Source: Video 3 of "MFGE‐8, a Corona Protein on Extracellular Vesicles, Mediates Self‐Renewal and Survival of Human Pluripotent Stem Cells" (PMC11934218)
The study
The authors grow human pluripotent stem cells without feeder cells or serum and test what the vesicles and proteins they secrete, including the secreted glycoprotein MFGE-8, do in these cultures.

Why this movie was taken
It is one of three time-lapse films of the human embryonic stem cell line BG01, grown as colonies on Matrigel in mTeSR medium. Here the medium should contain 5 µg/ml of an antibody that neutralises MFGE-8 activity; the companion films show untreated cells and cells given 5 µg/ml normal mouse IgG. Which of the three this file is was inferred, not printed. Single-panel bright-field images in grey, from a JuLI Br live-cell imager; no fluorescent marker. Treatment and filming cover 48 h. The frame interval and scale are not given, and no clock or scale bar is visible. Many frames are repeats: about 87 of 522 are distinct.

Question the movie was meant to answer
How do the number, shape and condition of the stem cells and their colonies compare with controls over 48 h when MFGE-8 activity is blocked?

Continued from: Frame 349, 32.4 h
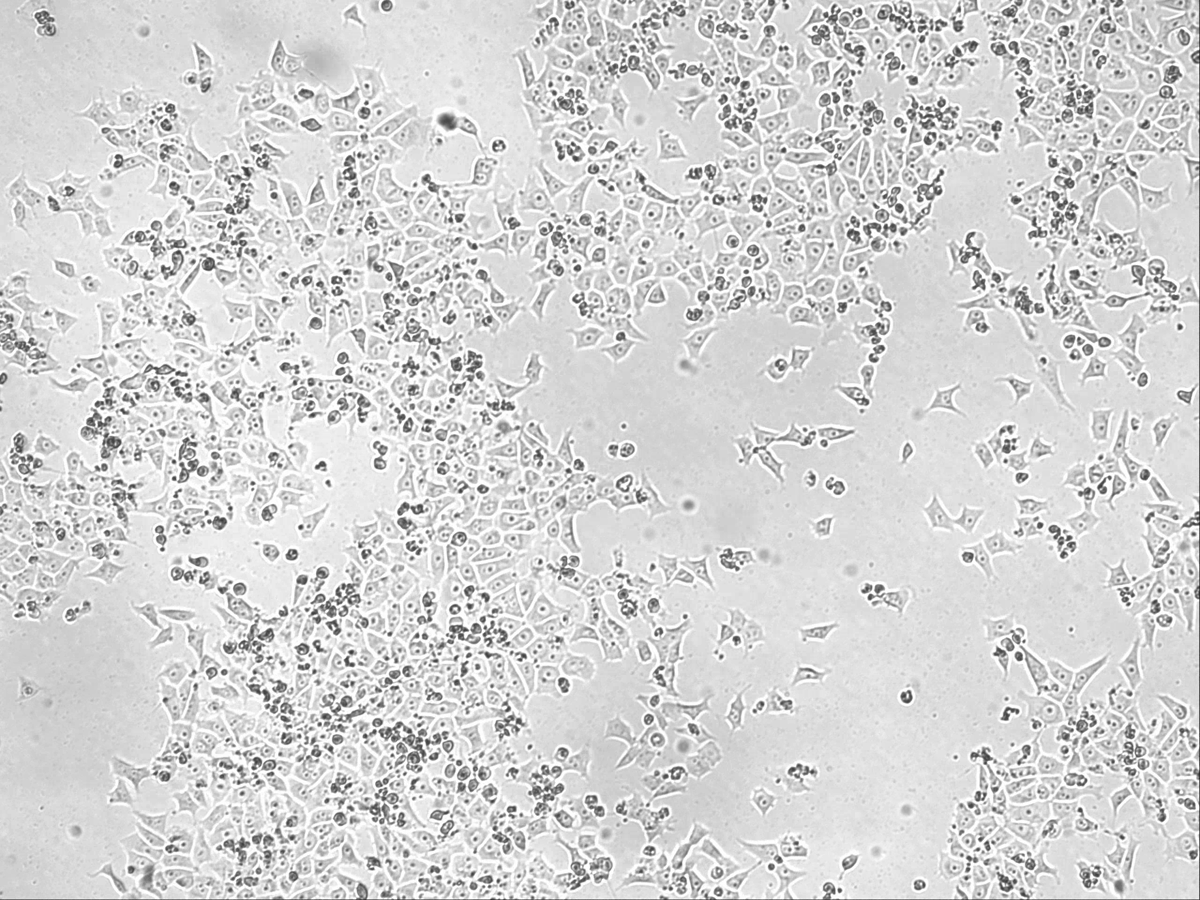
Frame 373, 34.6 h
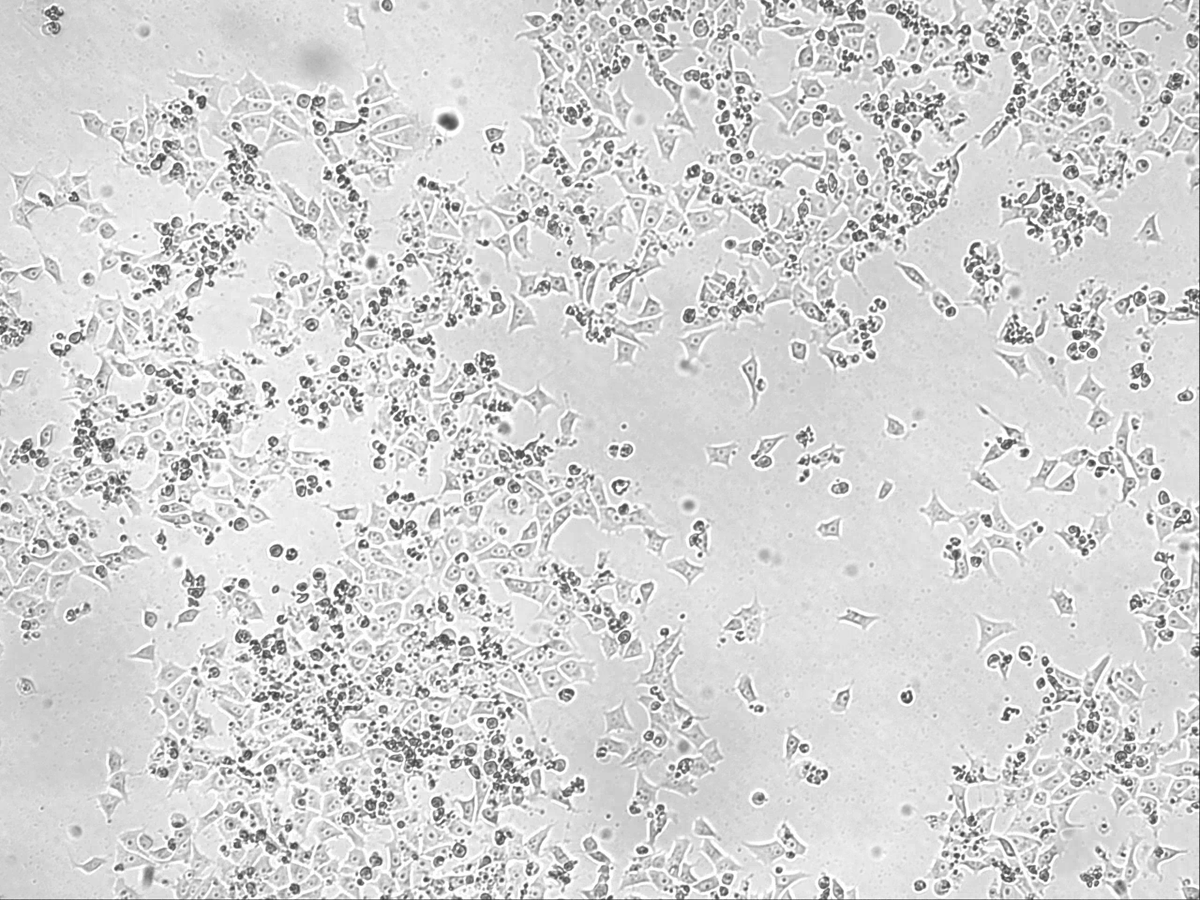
The colonies are now breaking up from within, as contraction and cell death outpace repair. In the upper-left colony, the top band of broad cells pulls away from those below and gaps open through the interior. The upper sheet, still largely continuous at 32.4 h, develops holes and a ragged lower margin, while part of the far-right colony contracts into an isolated clump. Cells along the upper sheet's right edge stretch into a thin arc, suggesting that tension is concentrated on fewer junctions.

The lower colony carries denser rounded cells with many small fragments among them. Fragmentation favours apoptosis over mitosis, strengthening the 32.4 h suspicion of rising death, although no death marker is present. Dying cells probably remove junctional partners, and lost contact may in turn promote death. Spindle cells extend along the open gap by about 33.5 h, then shorten or separate by 34.6 h without bridging it.

Many single cells remain spread, so Matrigel adhesion has not failed generally. The probable control films show neither interior holes nor contracted clumps at the matching frame; their sheets are still closing gaps. The breakup is therefore particular to this culture, as expected if it is the anti-MFGE-8 one.

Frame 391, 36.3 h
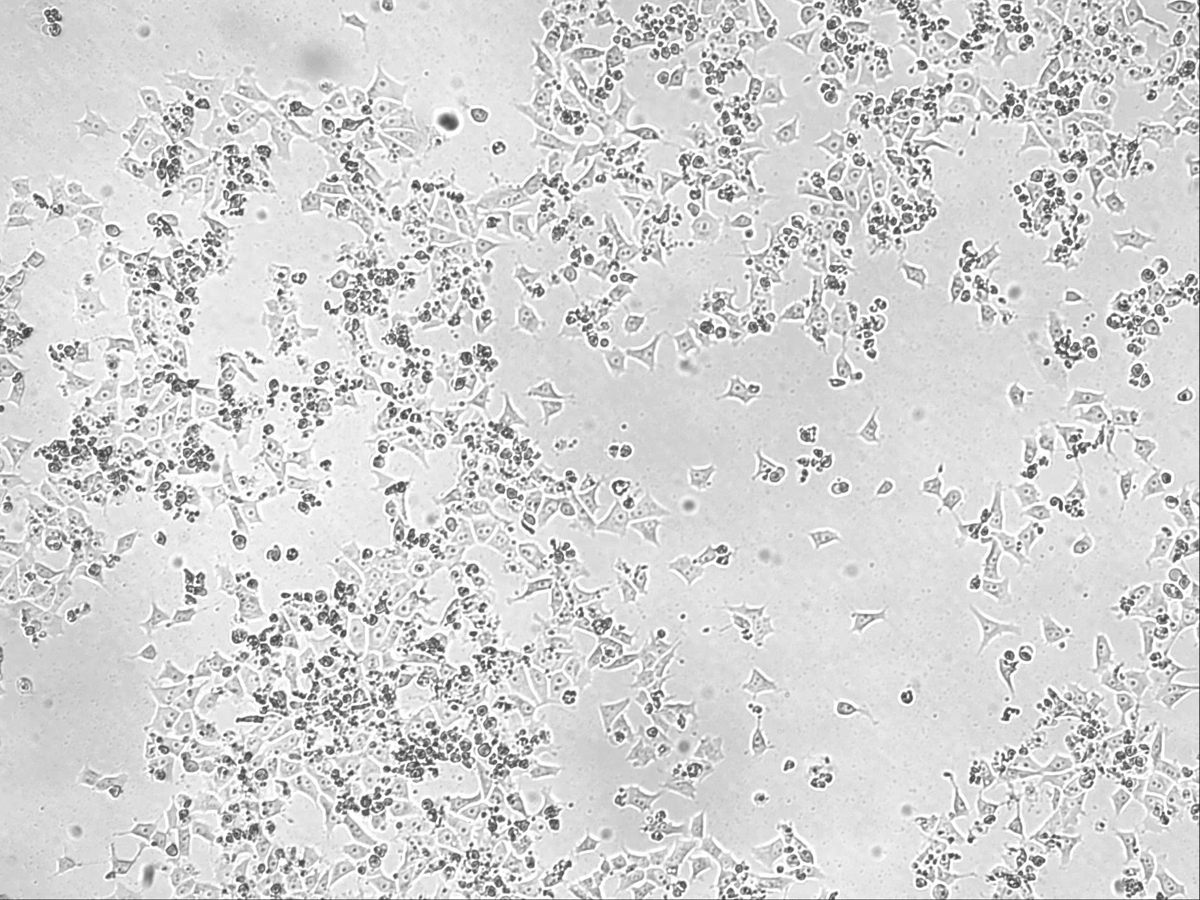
The colonies are being pulled into a coarse network, as contraction concentrates the surviving junctions into strands and knots while bare matrix opens between them. In the upper-left and rectangular colonies, interior holes enlarge and partly merge from about 35.2 h, stranding a small column of cells between two gaps, while rounded cells crowd into denser clumps along the strands. The upper sheet splits into ragged lobes. Its stretched right-hand arc gives way by about 35.7 h and its cells gather into a compact cluster, consistent with tension released when a few overloaded junctions or adhesions fail.

Dead-looking cells lying on bare matrix barely move, so living cells' contraction probably gathers the clumps, although new rounding may add to them. The lower colony keeps more continuity despite heavy debris, perhaps because its denser packing shares the load. Many isolated cells still spread and change shape, so matrix adhesion persists. Colony cohesion and survival are now failing together, but not from the same moment: rounded cells had been increasing since about 10 h, whereas attached area shrank only after about 31 h. Earlier strands did tear locally, so this order does not show which drives the other.

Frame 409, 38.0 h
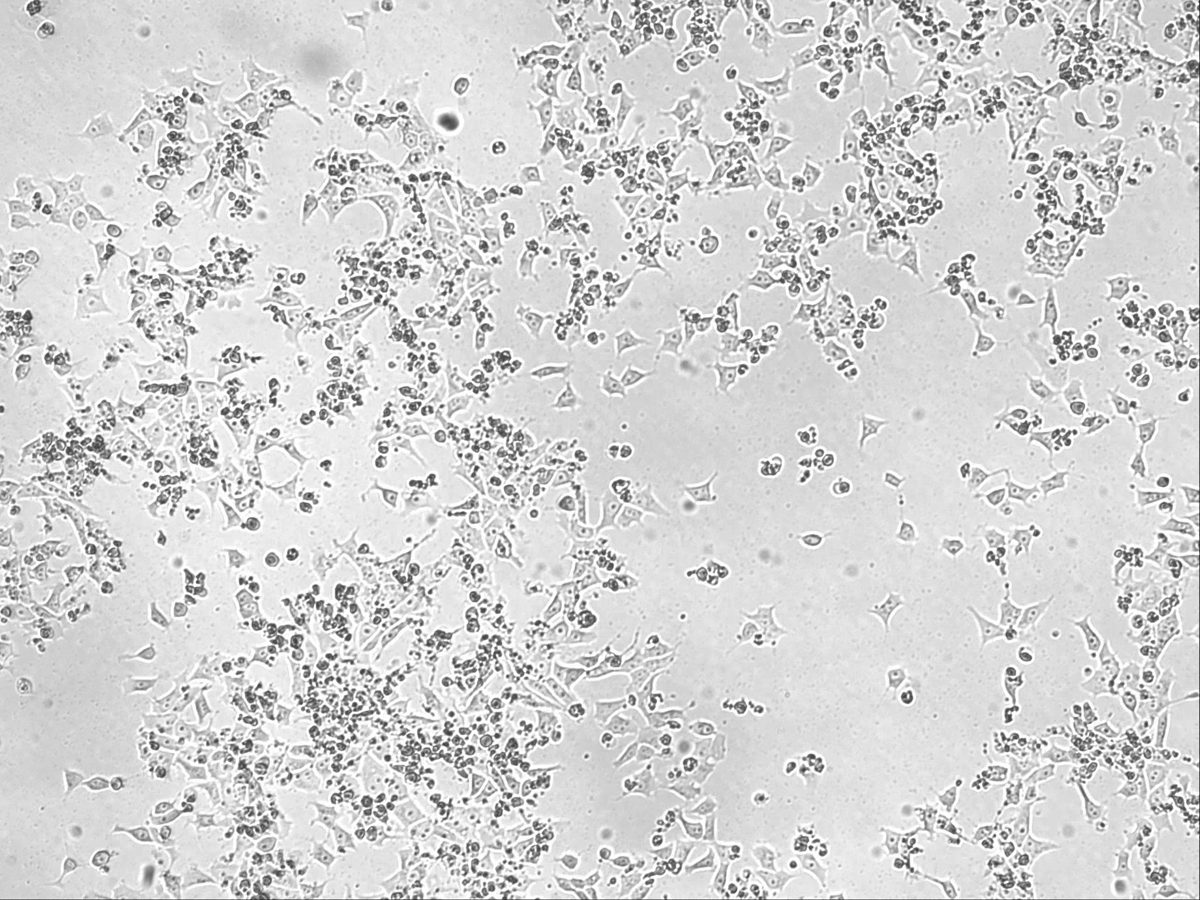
The network is now coming apart into islands as its narrowest links fail. Between the left colony and the upper sheet, a cell stretches out by about 36.8–37.1 h and the contact is lost by about 37.4 h, so the fusion of about 31 h was reversible. The top band of the upper-left colony also parts, leaving a long-tailed cell at the break. Nearby, cells bend into a smooth arch over bare matrix, so they remain under tension. Repair continues: a spindle-shaped cell now spans from the stranded column toward the neighbouring strand.

A few isolated cells that were spread at 36.3 h have rounded up or been replaced by beaded fragments; one, still angular at 37.4 h, is only beads by 38.0 h. Loss of matrix contact is therefore probably spreading beyond the colonies, perhaps as apoptosis. The lower colony also opens internally and its flank cells elongate, so its denser packing, which I credited at 36.3 h, delays loosening at best. Rounded cells now cover about ten times their starting area, against roughly twofold or less in the probable control films, whose sheets are still intact.

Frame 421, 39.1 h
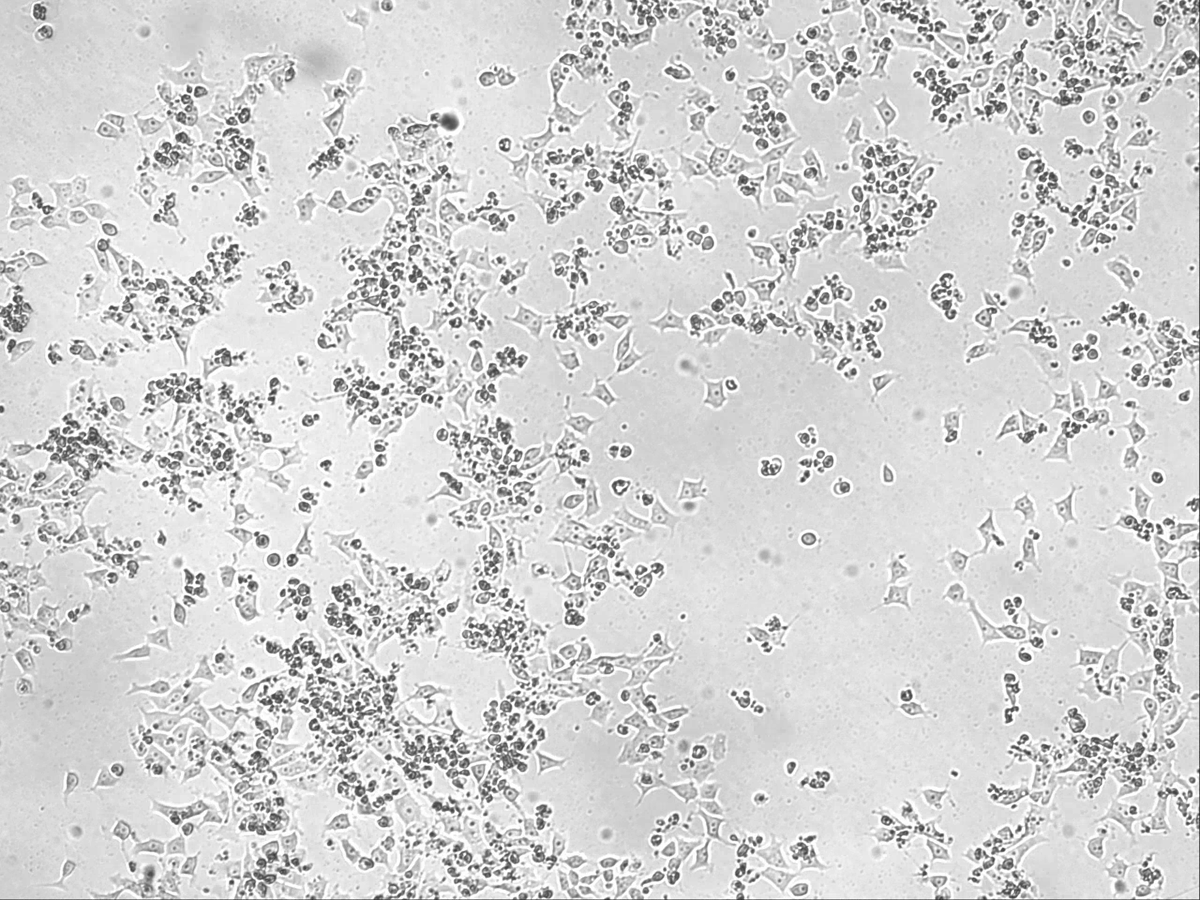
The lower colony is now tearing open from within, so the loosening seen at 38.0 h has become outright failure. Elongated cells that joined its centre to its right flank lose their links by about 38.5 h. A gap opens and becomes broad and rounded by 39.1 h, with rounded cells packed along its rim and a thinly spread cell reaching into it. Surviving cells probably draw the torn edges back by actomyosin contraction, carrying attached dead cells with them. Because clumping concentrates old debris, the darker rim does not by itself show new death.

The smooth arch in the upper-left colony also collapses by about 38.5 h, and its cells shorten into a dense strand. A few isolated cells right of the colonies lose their spread shape, one becoming round and another a beaded cluster. This supports loss of matrix grip, probably with apoptosis, although nearby small groups remain spread. No such tearing occurs in the probable control sheets at the matching frame.

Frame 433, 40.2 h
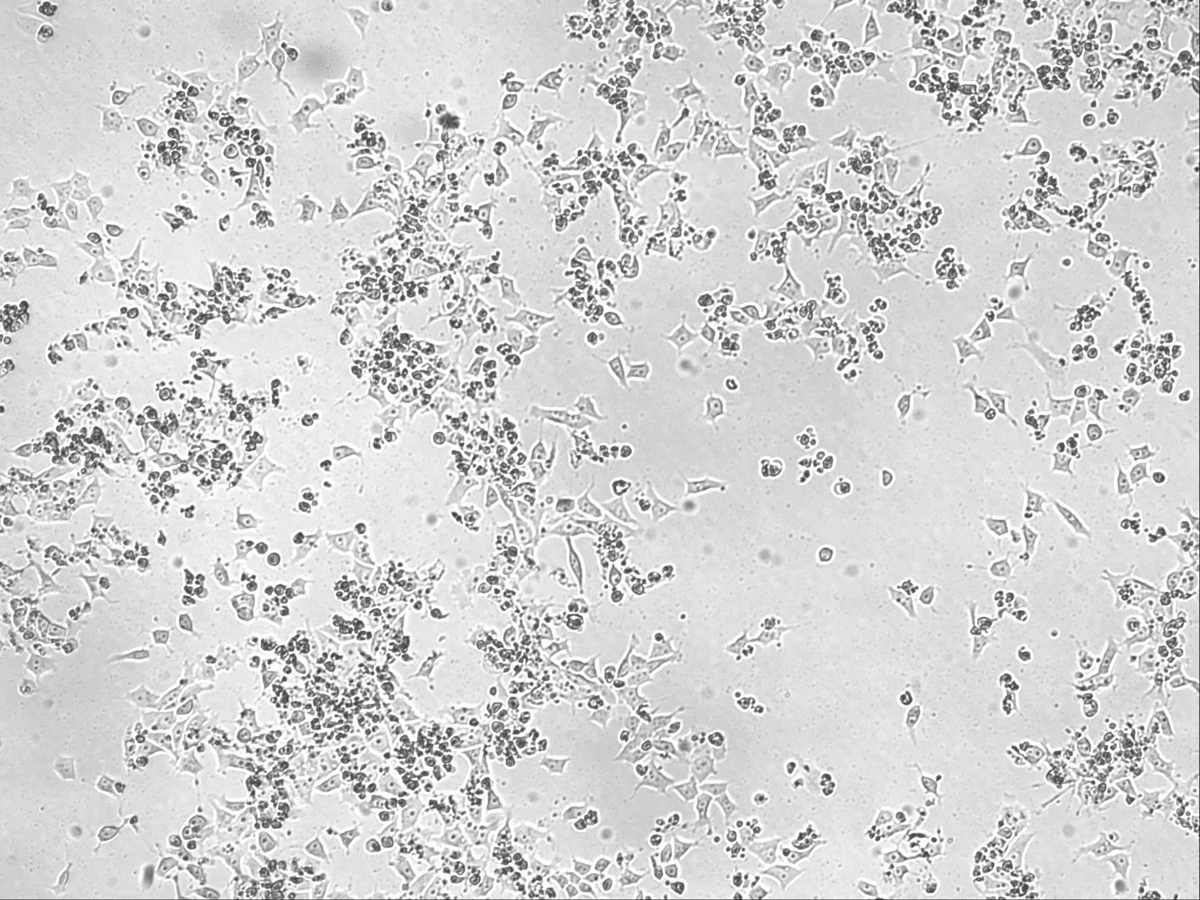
The living cells are still crawling and re-spreading, so the colonies are rearranging as well as falling apart. In the lower colony, the gap that opened by 39.1 h partly closes at its lower end as the crowded rims move together, but the cells above it separate. The gap now opens upward onto bare matrix. Beside the upper colonies, the compact cluster formed when the right-hand arc failed spreads its marginal cells and regains contact with neighbouring sheet cells. In the left colony, by contrast, cells bordering the small arch draw together into a dense knot, probably through actomyosin contraction.

Several cells along the central strand and right of the colonies become spindle-shaped, suggesting traction and migration once neighbours are lost. One beaded cluster I linked to apoptosis at 39.1 h now appears to include a spread cell, so that reading was too strong for it. A second isolated cell has stayed a motionless string of beads since 38.0 h, which fits real death. Survival is still poor: rounded cells cover about 6% of the field, against 1–1.6% in the probable controls, where attached cells still cover 80% or more.

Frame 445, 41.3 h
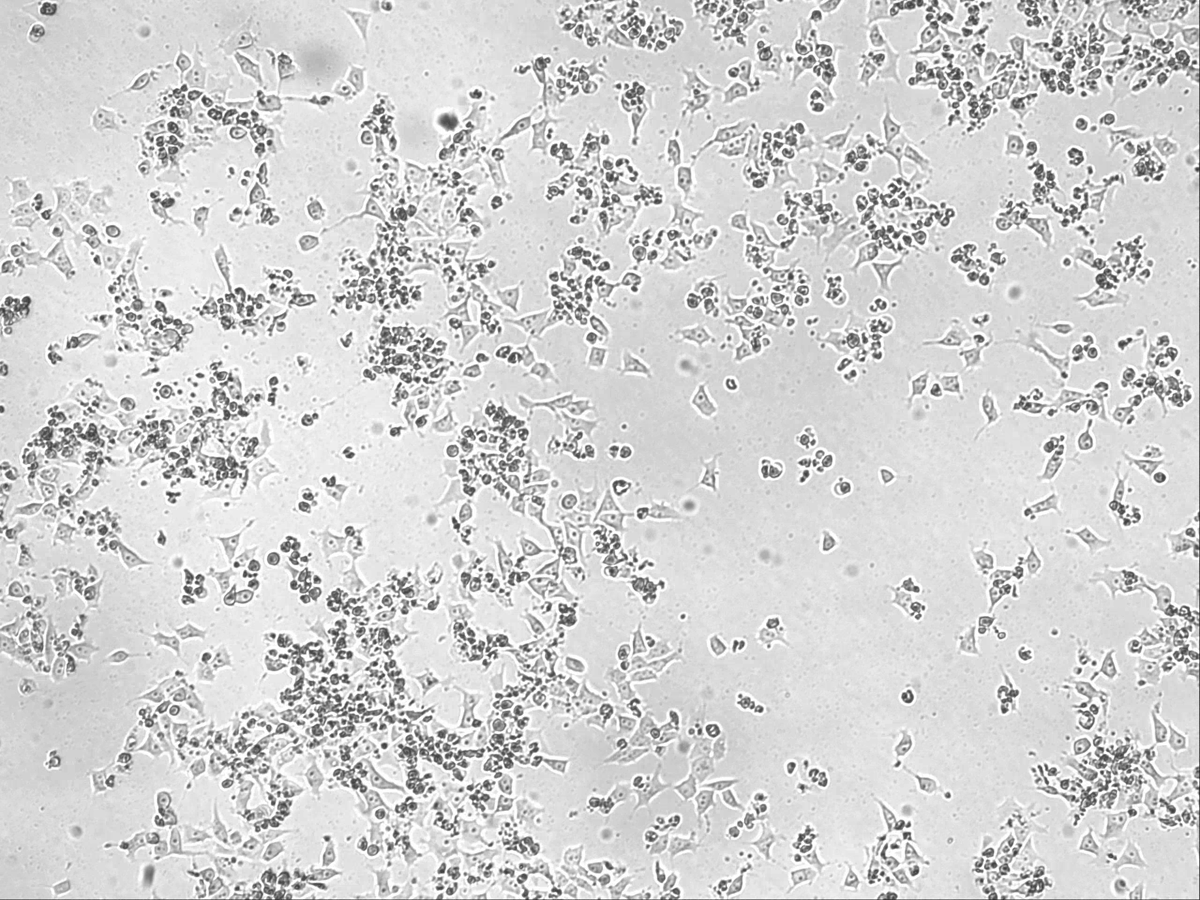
The surviving colonies are dividing into smaller knots because their narrow links keep failing, although individual cells can still grip the matrix and crawl. By 41.3 h the upper-left band has parted into two clumps, and the column hanging from the top colony has broken into separate groups. A chain of rounded cells in the far-right colony has collapsed toward a clump. The central strand also thins where its dense upper knot meets the group below. Probably, contraction is still outpulling the few remaining junctions; death of bridging cells could also contribute.

An isolated cell in the open area, round at 40.2 h, is angular and spread by 40.7 h and remains so, so loss of spread shape can be reversible; I leaned too heavily on it as a sign of death at 38.0–39.1 h. Beside the lower colony, a chain of rounded cells becomes joined to its upper edge, probably towed by attached living cells, while nearby debris on bare matrix stays put. Overall cohesion keeps declining, whereas the probable control cultures remain continuous sheets at the matching frame.

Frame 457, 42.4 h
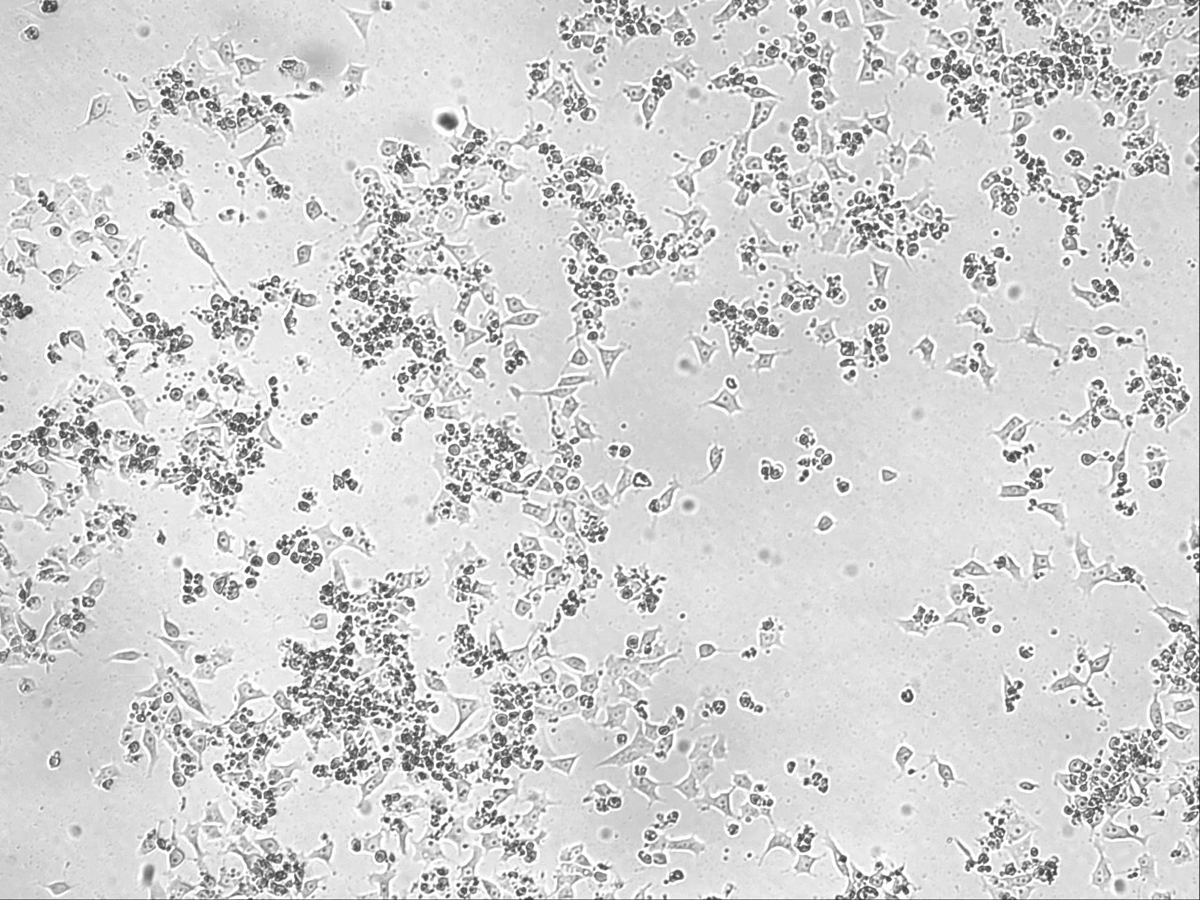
The surviving cells keep crawling and changing partners, so colony fragments regroup without restoring a sheet. The chain of rounded cells that had joined the lower colony leaves it by about 41.9 h and gathers into a compact clump beside a spread living cell, while neighbouring debris on bare matrix stays put. This supports active hauling and shows that the join I described at 41.3 h was brief. Below the top colony, separated groups re-link into a curved chain reaching toward the central strand, so that breakup was partly reversible too.

The knot at the middle of the central strand rounds up, probably through actomyosin contraction, as its spread left margin retracts by 42.4 h. Along the lower colony's left flank, however, cells become elongated, and one triangular cell stretches across its internal gap. Adhesion and motility therefore persist in many cells. Dense rounded cells and fragments still suggest poor survival, but clumping obscures any new death.

